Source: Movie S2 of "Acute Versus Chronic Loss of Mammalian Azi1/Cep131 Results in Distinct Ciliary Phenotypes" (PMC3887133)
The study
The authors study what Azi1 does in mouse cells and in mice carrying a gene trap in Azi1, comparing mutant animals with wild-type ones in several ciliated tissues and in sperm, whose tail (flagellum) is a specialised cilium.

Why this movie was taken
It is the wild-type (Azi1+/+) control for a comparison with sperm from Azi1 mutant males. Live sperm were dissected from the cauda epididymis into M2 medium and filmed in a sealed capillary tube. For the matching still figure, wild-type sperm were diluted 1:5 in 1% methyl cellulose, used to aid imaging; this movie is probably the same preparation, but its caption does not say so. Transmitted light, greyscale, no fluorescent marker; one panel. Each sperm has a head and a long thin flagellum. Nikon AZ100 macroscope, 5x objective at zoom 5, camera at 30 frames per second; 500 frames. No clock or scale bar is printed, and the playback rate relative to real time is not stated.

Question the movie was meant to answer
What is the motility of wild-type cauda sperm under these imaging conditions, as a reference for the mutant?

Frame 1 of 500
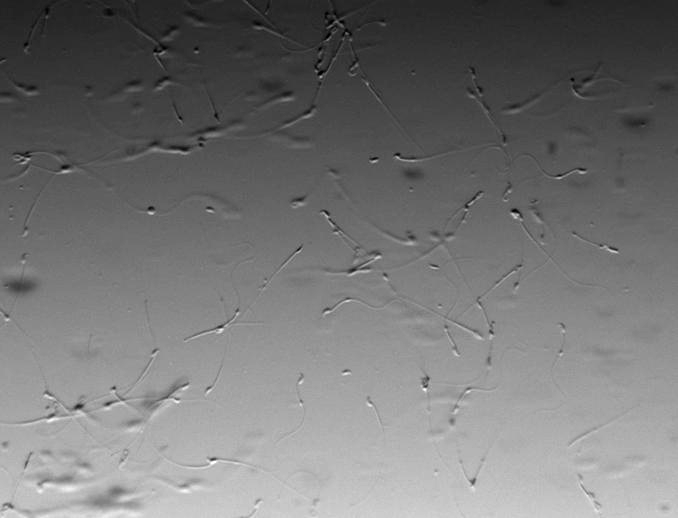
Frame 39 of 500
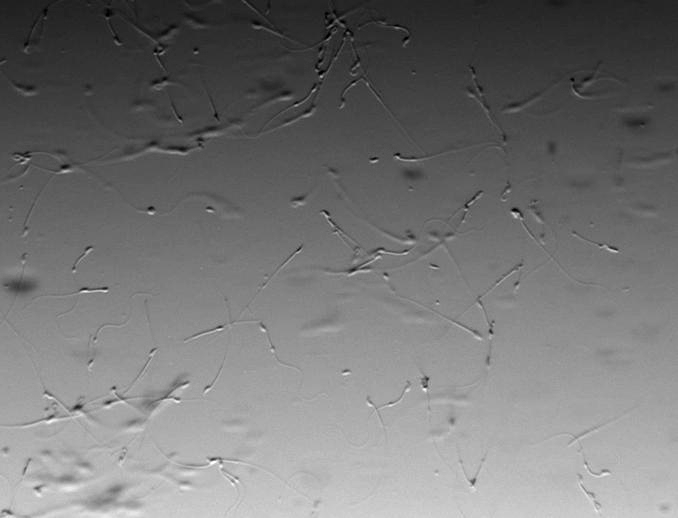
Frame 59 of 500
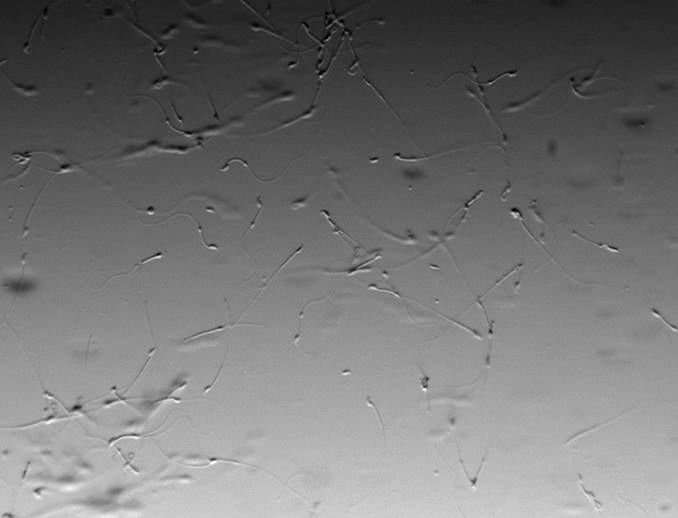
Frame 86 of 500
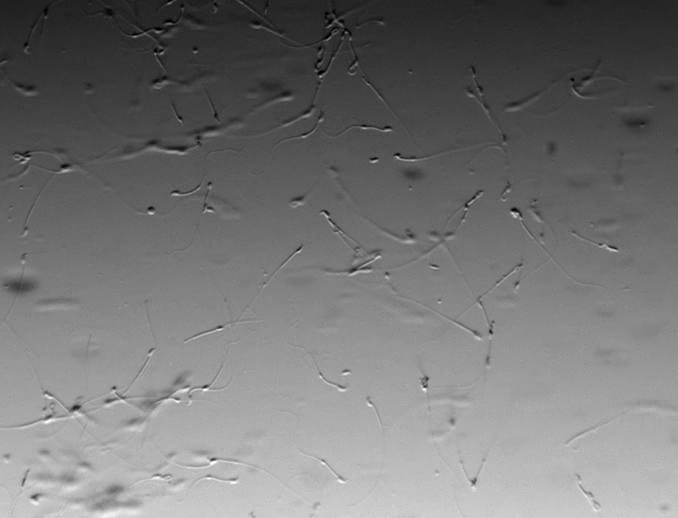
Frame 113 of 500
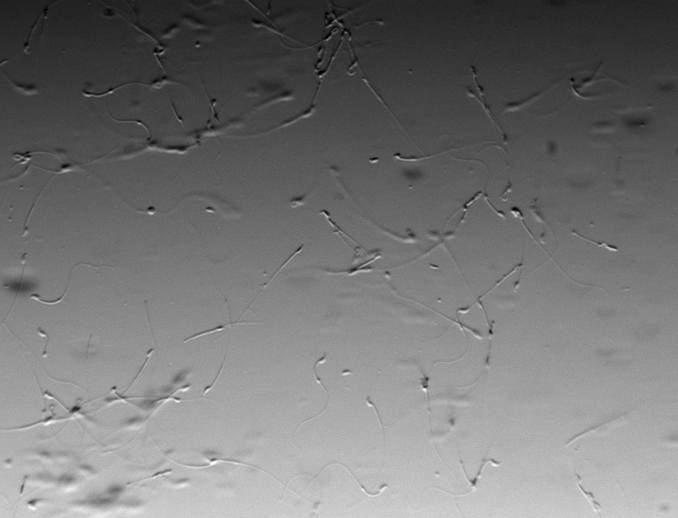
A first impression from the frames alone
One wild-type sperm probably circles the same patch about six times in the same clockwise sense, and the notes counted it as many cells. Seen in the sampled close-ups: a swimmer passes leftward through or beside the tangle, goes up the left side, turns right across the open area, then comes down again. Leftward passes fall near frames 15, 95-100, 172-182, 257-261, 320-328, 414 and 500. Rightward passes fall near 43, 134, 212-220, 295-300, 385 and 471. Late positions repeat closely at the same phase: right-heading at 300, 385 and 471; descending at 314, 400 and 485; leaving down-left at 328, 414 and 500. Each interval is about 85-86 frames, and earlier laps look like about 75-85 frames. Sampled positions join at one plausible swimming speed, and note 15's half-turn in about 41 frames predicts a full circle in about 82. Inference: several 'different' swimmers in the notes (left-edge, tangle-leaving and long-arc cells) are one cell. From other work cited in the notes, non-rolling mouse sperm circle because their waveform is asymmetric. Keeping one sense through repeated contacts fits a stable, cell-intrinsic bias plus confinement near a surface. The loop centre also seems to shift toward the left edge over time. This affects the control: motile counts and speeds would be pseudoreplicated, and high curvilinear speed would hide low net displacement.

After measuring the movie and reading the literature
One sperm swims the same circle six times
In this control movie one normal mouse sperm very probably swims round much the same clockwise loop about six times. Published work already describes circling by sperm that do not roll, and most neighbours follow curved paths too, some one way and some the other.

The first reader suspected that several swimmers in the lower-left of this wild-type control are one sperm lapping a loop. For one cell that holds. It passes leftward at the bottom of the loop six times and rightward at the top six times, about 82 frames apart (75-87), always clockwise on screen, with radius 82-98 px. The path was anchored by eye, so I checked it against the same path at wrong times: 96.5% of positions hold a moving cell at the right time and 1-4% at most wrong times, rising to 23% one lap later. Three encounters, at 140-153, 170-183 and 235-248, keep identity in every frame, and an anchor-free linker follows the cell closely through 33-167 and 174-269. It does less well later. Two absences of about 27 frames beyond the left edge are bridged only by inference: the cell returns near, but not exactly at, the predicted time and place. Over one lap the path is about 563 px and the net displacement about 41 px. The loop drifts left for about five laps and then partly returns.

The cause is not tested by this movie. Rolling, head side and surface distance are not resolved, and no wild-type movie without methyl cellulose exists. Published work makes circling ordinary: non-rolling mouse sperm circle clockwise or counter-clockwise according to which cheek is down (PMC4354980), and in bull sperm thicker media suppress rolling and yield wandering circles (PMC8387022). Methyl cellulose is stated for Fig. 7A, a projection of this field. Consistently, other swimmers here are curved, 23 clockwise and 30 counter-clockwise among 54 track fragments, with both senses in every frame. That excludes a single current. It also means the sense need not be a fixed property of the cell.

I cannot say that other cells keep their sense. All 20 tracks turning at least 180 degrees have one sign, but the linker dropped 29 of 36 real tracks mirrored to mimic a flip, so it would mostly miss one.

The published comparison is not harmed: the passages read use the movie only for motile against immotile, and sperm density came from a haemocytometer. Someone counting entries or reading path speed as progress would be misled by this cell. The mutant movie shows no travelling sperm (detector control), but was filmed without methyl cellulose. What is left as new is one unusually long record of a known behaviour.

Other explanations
1. More than one cell shares the loop. About 0.03 for frames 1-340; about 0.08 for a swap in either later gap. Against: matching period, radius, sense and re-entry place; only 2 left-edge entries in the automatic list, though that list missed some re-entries of this cell, so it undercounts. For: re-entry predictions are off by up to 12 frames and 30-60 px.
2. Circling imposed by the tangle or dark object. About 0.05. Against: circles occur elsewhere, e.g. near (460,340) in most 85-frame windows, and curvature keeps one sign through the tangle.
3. Fluid vortex or stage drift. Under 0.01: opposite senses coexist; no drift.
4. Tether to an unseen anchor. About 0.02: the centre wanders more than 100 px.
5. Intrinsic asymmetry without any role of methyl cellulose. Cannot be separated here; no wild-type movie without it.

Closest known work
Nearest: PMC4354980 (Babcock 2014, opened in passages). Same: mouse sperm, circling when not rolling, both senses. Differs: head side resolved, examples of 3-4.4 s, viscosity left for later study, and rare rolls that flip the sense.
PMC8387022 (opened in passages). Same: viscosity or viscoelasticity suppresses rolling and gives diffusive circular paths. Differs: bull sperm, controlled media.
PMC6023239 and PMC9502204 (opened in passages): restate the left/right-cheek rule; their 'always clockwise' path chirality concerns rolling cells.
PMC12737012 and PMC12912684 (search abstracts only): identity loss and overcounting in sperm tracking are recognised.
Left as new: only the length of one cell's record, about six laps.

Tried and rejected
First linking fragmented the loop. Seeded tracking drifted off in the tangle, so anchors were used. Mutant detector gave zero detections, accepted only after the injection control. Population sense-persistence: 0 opposite-sense joins against 14 same-sense joins, but synthetic flips were lost in 43 of 50 runs and mirrored real tracks in 29 of 36, while 36 of 36 unmirrored ones relinked; the 7 kept were all called mixed. The test cannot support 'cells do not flip', so that claim is dropped. 32 of 76 tracks end inside the field. Pixel size and playback rate are not given, so no micrometre speeds. 'The notes counted it as many cells' cannot be checked: I do not have the notes.

